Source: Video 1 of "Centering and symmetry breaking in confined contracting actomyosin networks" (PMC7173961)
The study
The authors enclose cytoplasmic Xenopus laevis egg extract in cell-sized water-in-oil droplets, where actin networks with myosin motors form on their own. They ask what sets the position of internal components in such a cell-free system.

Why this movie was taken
It is part of the basic description of the system, showing one droplet with no perturbation described. Left panel: bright-field. Right panel: spinning disk confocal image of the actin network, labelled with GFP-Lifeact (brighter means more actin). The paper calls the granular body seen in bright-field the aggregate, made of particulates from the crude extract; in the fluorescence panel it appears as a zone that excludes the network. The droplet is squashed in a 30 µm-high chamber to improve imaging, and the image plane is the equator. The printed clock runs from 00:00 to 01:37, most likely min:s (the format is not stated). Scale bar 20 µm.

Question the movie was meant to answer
How do the actin network and the aggregate behave over time in this droplet; does the network move, and if so in what pattern, and do its distribution or the aggregate's position change?

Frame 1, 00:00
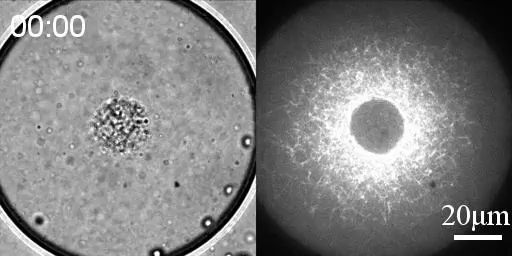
This droplet is an artificial cell: egg cytoplasm, with its actin, nucleators, crosslinkers, turnover factors and myosin motors, is enclosed by an oil interface and has no nucleus or membrane cortex of its own. In such extracts, nucleators keep assembling filaments, myosin pulls on the crosslinked network, and disassembly returns subunits to the cytosol for reuse. When these processes balance, a network can contract continuously without collapsing for good. The movie asks whether this one flows, in what pattern, and whether the aggregate keeps its place.

At the start the system is already organised. The particulates are gathered into one compact granular body, close to the middle of a droplet roughly 117 µm across. GFP-Lifeact shows actin packed most densely right around a sharply bounded, round exclusion zone about 22 µm wide, which matches the aggregate. Farther out the network thins into separate strands and clumps, and near the interface only a diffuse signal remains, probably unbound probe and sparse or monomeric actin.

This nearly radially symmetric gradient is what inward contraction would produce, but enhanced assembly at the aggregate surface could also produce it. One frame cannot show motion, so flow and stable centring remain to be tested.

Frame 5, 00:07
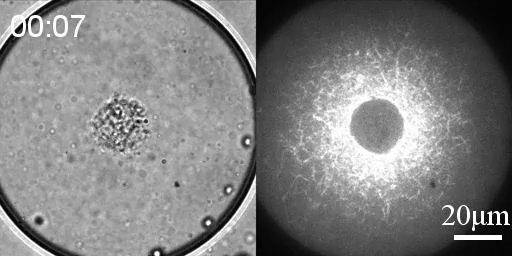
The actin network is already moving inward, from every side at once. Recognisable knots and a loop of strands on one flank keep their shape while they shift toward the aggregate by roughly 1-2 µm in seven seconds. Around the whole aggregate, with the clock read as min:s, actin 20 µm from its centre moves in at about 7 µm/min, at 30 µm at about 11 and at 40 µm at about 16. Speed that rises steadily with distance is what a mesh shortening at the same rate throughout would show, because outer strands are carried by all the shortening inside them. The mesh is therefore connected and contracting, probably under myosin pull, and its filaments are not drifting separately.

Yet the dense actin shell and its outward gradient keep nearly the same extent. Faint strands become visible in the sparse outer region, consistent with new assembly replacing the material that moves in. Disassembly near the aggregate probably balances the supply, but neither turnover step is resolved here, and strands could also enter from outside the focal plane.

The aggregate and its exclusion zone hold their place and size, as expected if inward forces are balanced around it. Seven seconds is too short to establish stable centring.

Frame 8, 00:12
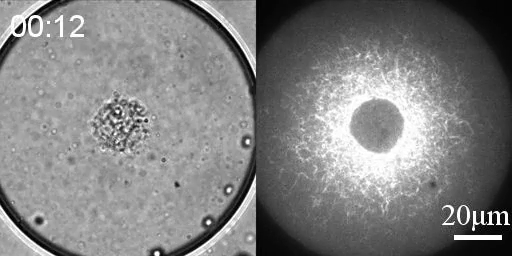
The network keeps flowing inward, and its overall distribution still does not change, which supports a balance between contraction and turnover more than a one-off collapse. Recognisable strands at the outer edge, including a branched tuft beyond the aggregate and strands on one flank, move toward it by about 1 µm in five seconds, as fast as before. The graded pattern also persists: actin 20 µm from the aggregate's centre moves at about 6 µm/min and actin at 40 µm at about 15. Strands travel from all sides while largely keeping their shape, as connected pieces of a crosslinked network would, probably pulled by myosin.

The dense shell shows no clear build-up, although its signal is close to saturation and small changes could be hidden. Filaments arriving there are probably disassembled, with the subunits returning through the cytosol to the thin periphery.

A small particle in the outer network moves hardly at all, so it may be only weakly coupled to the flowing actin or stuck to a chamber wall. The aggregate stays in place, consistent with balanced forces around it.

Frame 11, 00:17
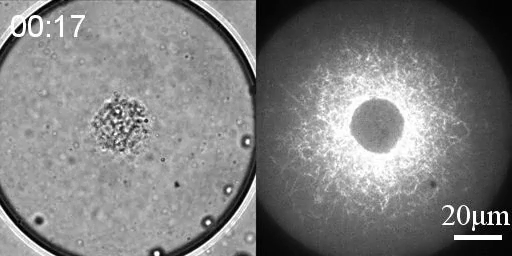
The contractile flow continues and the network's distribution does not change, so the steady-state reading now covers 17 seconds. A loop of strands on one flank and the branched tuft on another side of the aggregate both move inward by about 1 µm while staying recognisable. That again fits a crosslinked network shrinking as a connected sheet, probably under myosin pull. The outer edge does not retreat with these strands: faint filaments still lie beyond them, so new assembly in the periphery, or entry from other planes, probably replaces what has moved in.

The small particle in the outer network keeps its place while strands around it advance. It lines up with a dark speck in bright-field, so it is a real object that the flow does not carry, perhaps held at a chamber wall.

The exclusion zone keeps its size and position despite material converging on it, consistent with balanced inward forces. Whether it would return if displaced is not tested here.

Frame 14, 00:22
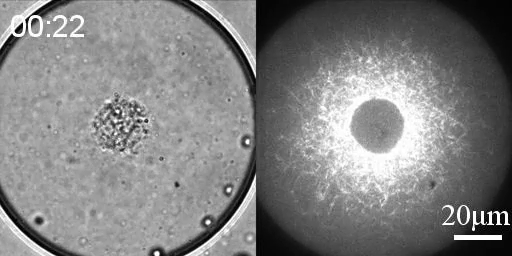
The actin network keeps contracting toward the aggregate with no sign of exhaustion, extending the apparent steady state to 22 seconds. The loop of strands on one flank and the branched tuft on another side each advance inward by roughly 1 µm, close to the earlier speed. The loop has become less distinct, perhaps because filaments within it are turning over and being compacted, although drift out of the focal plane would look the same.

A small granule outside the aggregate in bright-field also shifts slightly toward it, by about 0.5 µm. If that continues, the flow may be carrying particulates inward, a plausible way for the aggregate to have gathered. The darker particle farther out still barely moves, so coupling to the network differs between objects.

The exclusion zone keeps its size and place, and the surrounding density gradient is unchanged, as expected if assembly and disassembly balance the inward transport.

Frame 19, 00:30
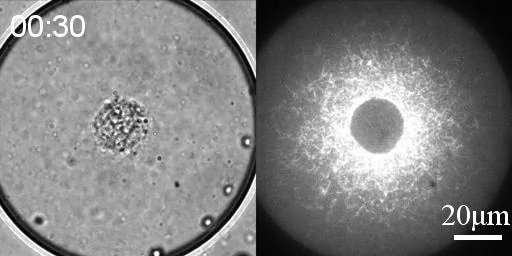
The network is still contracting inward, and the steady state now spans 30 seconds. The branched tuft moves roughly another 1 µm toward the aggregate in eight seconds and becomes less distinct. Flow at any given distance has changed little (about 8 µm/min at 25 µm from the aggregate's centre, 14 at 40 µm), so the tuft's modest pace says more about where it now lies than about the motor activity. Turnover within the strands could explain its fading, as could movement out of focus. Fine filaments still occupy the outer zone, consistent with continued renewal.

The small granule beside the aggregate advances by another 0.5-1 µm, which strengthens the idea that the flow carries some particulates inward. By contrast, specks near the interface, where actin is sparse, wander in different directions by up to about 2 µm with no shared inward or outward drift. They are probably diffusing, because little network is there to drag them, and they give no sign of an outward return flow of cytosol. The darker particle within the outer network remains fixed.

The aggregate and exclusion zone keep their place and size, still consistent with balanced inward forces, though nothing here tests recovery from displacement.

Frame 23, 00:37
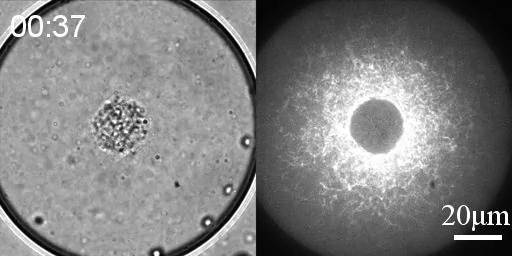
The network keeps contracting from opposite sides without slowing: a compact actin knot on one flank and a strand at the outer edge of the other each move about 1.5-2 µm toward the aggregate in seven seconds. Those speeds are what the graded flow gives for actin this far out: 12-14 µm/min at 35-40 µm from the aggregate's centre, against about 7 µm/min at 20 µm. The whole mesh therefore still shortens at one common rate.

The outer strand, a cluster at first, now stands out as a thin line roughly 10 µm long. It may have been straightened or bundled by tension, or more of it may have entered the focal plane.

The small granule beside the aggregate travels inward again, by about 1 µm, which strengthens the case that the flow carries some particulates. The dark particle in the outer network still does not follow.

The exclusion zone, dense shell and outer strand zone keep their extent, so renewal probably still matches inward transport at 37 seconds.

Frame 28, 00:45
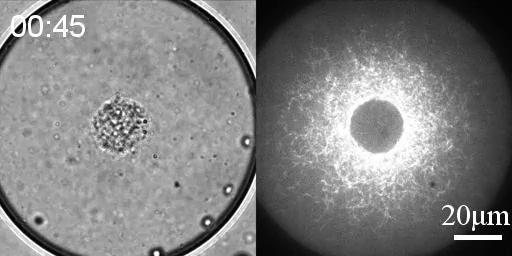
The contractile flow persists, and the network renews at its rim as it moves. A long strand at the outer edge of the dense zone shifts toward the aggregate by 1-1.5 µm in eight seconds, and a thin strand on the opposite flank moves inward by about as much in five. The first strand keeps its outline but stands out less from its surroundings, because other filaments now crowd around it.

Beyond it, fine strands and a small tuft have become more visible where the signal was faint. Because the rim refills while the material inside it leaves, new assembly probably feeds the periphery, though entry from other planes could contribute.

The small granule advances another 1 µm toward the aggregate, matching the nearby actin, as cargo trapped in the mesh would. The darker particle still stays put.

The dense shell and exclusion zone are unchanged at 45 seconds, consistent with balanced turnover and inward forces.

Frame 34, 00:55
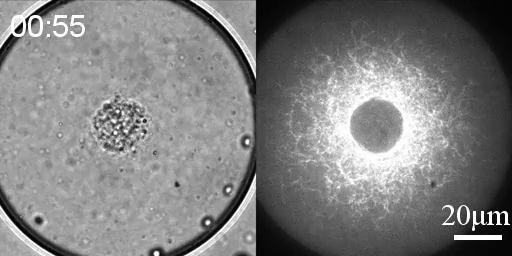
The network keeps contracting and refilling its rim at 55 seconds. Fine, branched strands now stand out farther from the aggregate on one side, where the signal was fainter ten seconds earlier. New assembly from cytosolic subunits probably supplies them, though entry from other planes remains possible. Strands at the border of the dense zone change shape as they go, but the mesh as a whole still moves in from every side, at about 6 µm/min 20 µm from the aggregate's centre and 13 µm/min at 40 µm.

The small granule, now about 19 µm from that centre, moves in by about 1 µm in ten seconds, or roughly 6 µm/min. The actin right around it moves at nearly the same speed, so the granule reads out the local mesh: it lags the outer strands because the mesh near the aggregate is itself slow, as contraction at one common rate requires.

The dark particle still does not follow. The exclusion zone and dense shell keep their place and extent, consistent with balanced turnover and inward forces.

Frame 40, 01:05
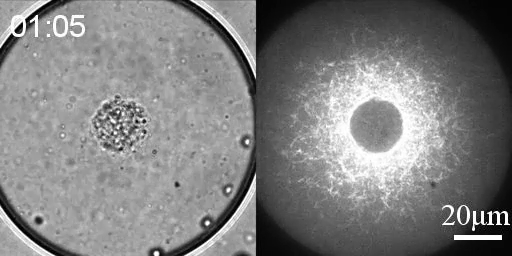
The contractile flow continues, and particulates now report it from opposite sides of the aggregate. The tracked granule, about 18 µm from the aggregate's centre, moves in by only about 0.5 µm over ten seconds, while another on the opposite side, at about 25 µm, advances about 1 µm. This strengthens the idea that moving actin mesh carries trapped cargo inward. The actin around them shows the same grading from all sides, about 5 µm/min at 18 µm, 8 at 25 µm and 14 at 40 µm, so the farther granule moves more because its surroundings do.

A curved strand within the network also moves toward the aggregate, by roughly 2 µm, and loses contrast as it enters denser actin. Turnover or compaction could explain the fading. Meanwhile, branched filaments still occupy the rim and become more distinct in places, so assembly probably keeps resupplying it, although entry from other planes remains possible.

The dark particle stays fixed, as a wall-bound object would. The dense shell and exclusion zone keep their extent and position at 65 seconds, consistent with balanced turnover and inward forces.

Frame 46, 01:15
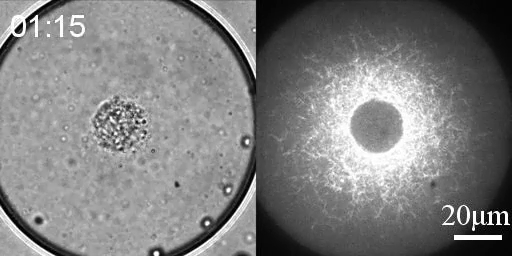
The network keeps contracting while its outer rim is repopulated, so the steady state now spans 75 seconds. A compact actin knot on one flank moves about 0.8 µm toward the aggregate in five seconds, or roughly 10 µm/min. Averaged around the aggregate, actin 30 µm from its centre moves at about 10 µm/min and at 40 µm at about 13-14, roughly a tenth slower than at the start. Contraction may be easing slightly, but it is far from running down.

Meanwhile, thin curved filaments become distinct up to about 40 µm from the aggregate's centre, where ten seconds earlier there was mostly diffuse signal. Assembly from cytosolic subunits, probably returned by disassembly nearer the aggregate, could build them, although filaments entering the focal plane would look similar.

The tracked granule advances only about 0.5-0.7 µm in ten seconds, slower than the knot farther out, in keeping with the slower mesh close to the aggregate.

The dark particle stays fixed. The dense shell and exclusion zone keep their extent and position, as expected if turnover and inward forces remain balanced.

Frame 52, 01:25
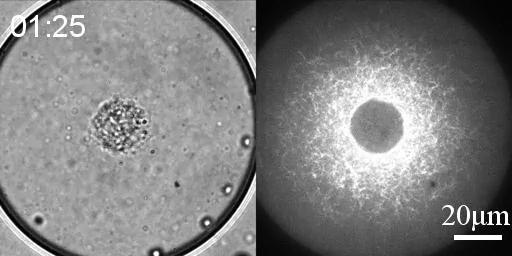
The network keeps contracting and its rim keeps changing composition, so the steady state now reaches 85 seconds. A compact knot at the border of the dense zone and a hooked strand on the opposite flank each move roughly 1 µm toward the aggregate within about five seconds, similar to earlier speeds.

Some long outer filaments that stood out ten seconds ago have faded, while finer strands occupy other parts of the rim. Individual filaments are therefore transient although the zone persists. Disassembly with fresh assembly could explain this exchange, as could movement through the focal plane.

The tracked granule now stops advancing, about 17 µm from the aggregate's centre, whereas one farther out on the opposite side moves in about 1.5-2 µm. Actin at 17 µm normally still moves at almost 5 µm/min, so distance alone does not explain the stall. The mesh right beside the granule has lately crept at only about 3 µm/min, so a local lag in the network probably accounts for part of it. Crowding by the dense shell or a loosened grip could account for the rest.

The dark particle stays fixed, and the aggregate, exclusion zone and dense shell hold their place and extent, consistent with balanced inward forces and turnover.

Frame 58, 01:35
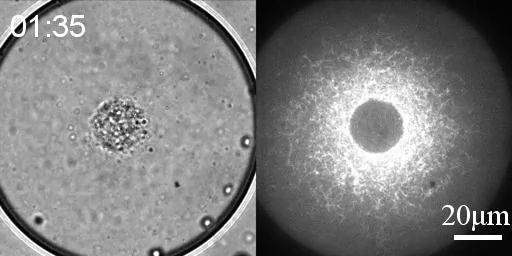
The network is still contracting at 95 seconds, and particulates keep moving in with it. Two neighbouring granules on one side of the aggregate advance by about 1 and 2 µm in ten seconds. The tracked granule on the opposite side starts moving again and covers about 1 µm, as the actin beside it returns to nearly 6 µm/min. Its stall was therefore a pause, not a final arrest against the dense shell.

A compact actin knot farther out travels inward by roughly 1.5 µm, or about 8-9 µm/min, a little slower than average for its distance. Individual knots scatter in this way, but around the whole aggregate the graded flow is intact: about 6 µm/min 20 µm from its centre, 10 at 30 µm and 14 at 40 µm. The mesh as a whole still fits contraction at one common rate.

Fine strands still populate the rim in altered arrangements, and the shell does not visibly thicken, as expected if assembly outside and disassembly inside, probably linked by subunit recycling, balance myosin-driven transport. The dark particle remains fixed. The aggregate also holds its central place, consistent with balanced inward forces, although active recentring was never tested.

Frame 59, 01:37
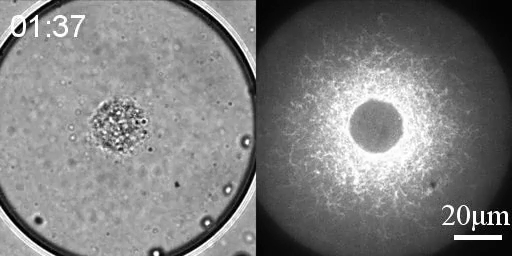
The network goes on contracting through the last image. In about two seconds actin still shifts inward on all sides, by about 0.3 µm at 20-25 µm from the aggregate's centre and 0.5-0.6 µm at 40 µm, at the same graded speeds as before. One granule beside the aggregate shifts inward by about 0.3 µm, while the neighbouring pair barely moves. Small particles farther out, where actin is sparse, shift by up to about 1 µm in no common direction, as diffusion in the cytosol would produce.

Across 97 seconds, then, the actin network moved inward from all sides, while its dense shell, outer gradient and exclusion zone kept their extent. Actin arriving near the aggregate without piling up must be lost there, and the rim that sends it must be resupplied. Myosin-driven contraction matched by disassembly inside, subunit recycling and assembly outside would explain this, though the movie images neither myosin nor turnover directly. The aggregate stayed near the droplet's centre throughout, as balanced inward forces would allow. Displacing it, or disrupting the actin, would be needed to show whether the flow actively centres it.

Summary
This droplet of egg extract sustains a contractile actin flow around a central aggregate. At 00:00 the actin is already densest around the 22 µm exclusion zone and thins into separate strands up to about 40 µm from its centre. From the first seconds to 01:37 the network moves inward on every side. Its speed rises almost in proportion to distance, from about 6 µm/min at 20 µm from the aggregate's centre to 10 at 30 µm and 14 at 40 µm. The whole mesh thus shortens at one common rate, near 40% per minute, as a crosslinked network pulled by myosin probably would.

Rim filaments move in, fade and are replaced (clearest at 00:45-01:25), yet the dense shell and outer gradient keep their extent. With this flow, a constant gradient requires net loss of actin near the aggregate and net supply at the rim. Disassembly, recycling of subunits and new assembly would provide that, although neither myosin nor turnover is imaged, and some filaments could enter from other planes.

The network also carries cargo: one granule approaches the aggregate by almost 9 µm, at about the speed of the actin around it. The aggregate stays near the droplet's centre from start to end, consistent with balanced inward forces.

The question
The movie answers this clearly for this droplet over 97 seconds. The actin network flows continuously and almost symmetrically inward toward the aggregate, with no net rotation, and the graded speeds hold in every interval from 00:00-00:07 to 01:35-01:37. They fall by only about a tenth. This is a steady flow and not the periodic contraction waves described in other extract droplets (PMC7295813). Comparing 00:00, 00:45 and 01:37 shows that the distribution stays constant: mean actin signal at each distance changes by less than 4%, although near-saturated signal could hide small changes in the shell. The aggregate shifts by about 0.5 µm, close to measurement error.

Nothing displaces the aggregate here, so this movie does not show whether the flow centres it. In a companion movie from the same paper, an aggregate pulled aside by a magnet returns most of the way to the centre over several minutes, while another shows a steady droplet with its aggregate at the interface. Centring therefore can be active, but is not guaranteed.

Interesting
1. The contraction rate is nearly the same at 20 and 40 µm, although actin becomes several times sparser outward. Perhaps motor stress and the network's resistance both scale with density and cancel. I am confident of the speeds, not of the cause. Varying myosin or crosslinker concentration while mapping speed and density would test this.

2. The tracked granule moves at about 7 µm/min in the first 45 seconds, pauses from about 01:10 to 01:25, then resumes at about 7 µm/min. The adjacent actin also slows during the pause, so cargo probably follows local lags in the mesh. One granule is weak evidence; many beads of several sizes would show whether grip or crowding contributes.

3. The dark particle in the outer network never moves while actin advances around it. I am confident of this. It is probably attached to a chamber wall, so the mesh must deform, break or remodel to pass, unless the particle lies out of its plane. Focal stacks and a held bead could show which.

4. Distinct strands end 15-20 µm short of the interface, but faint inward motion is still detectable at about 45 µm from the aggregate's centre, so sparse filaments reach beyond the visible rim. If none bridge the remaining gap, any centring force would have to pass through the cytosol. More sensitive imaging, and displacing the aggregate in droplets of different sizes, would test this.

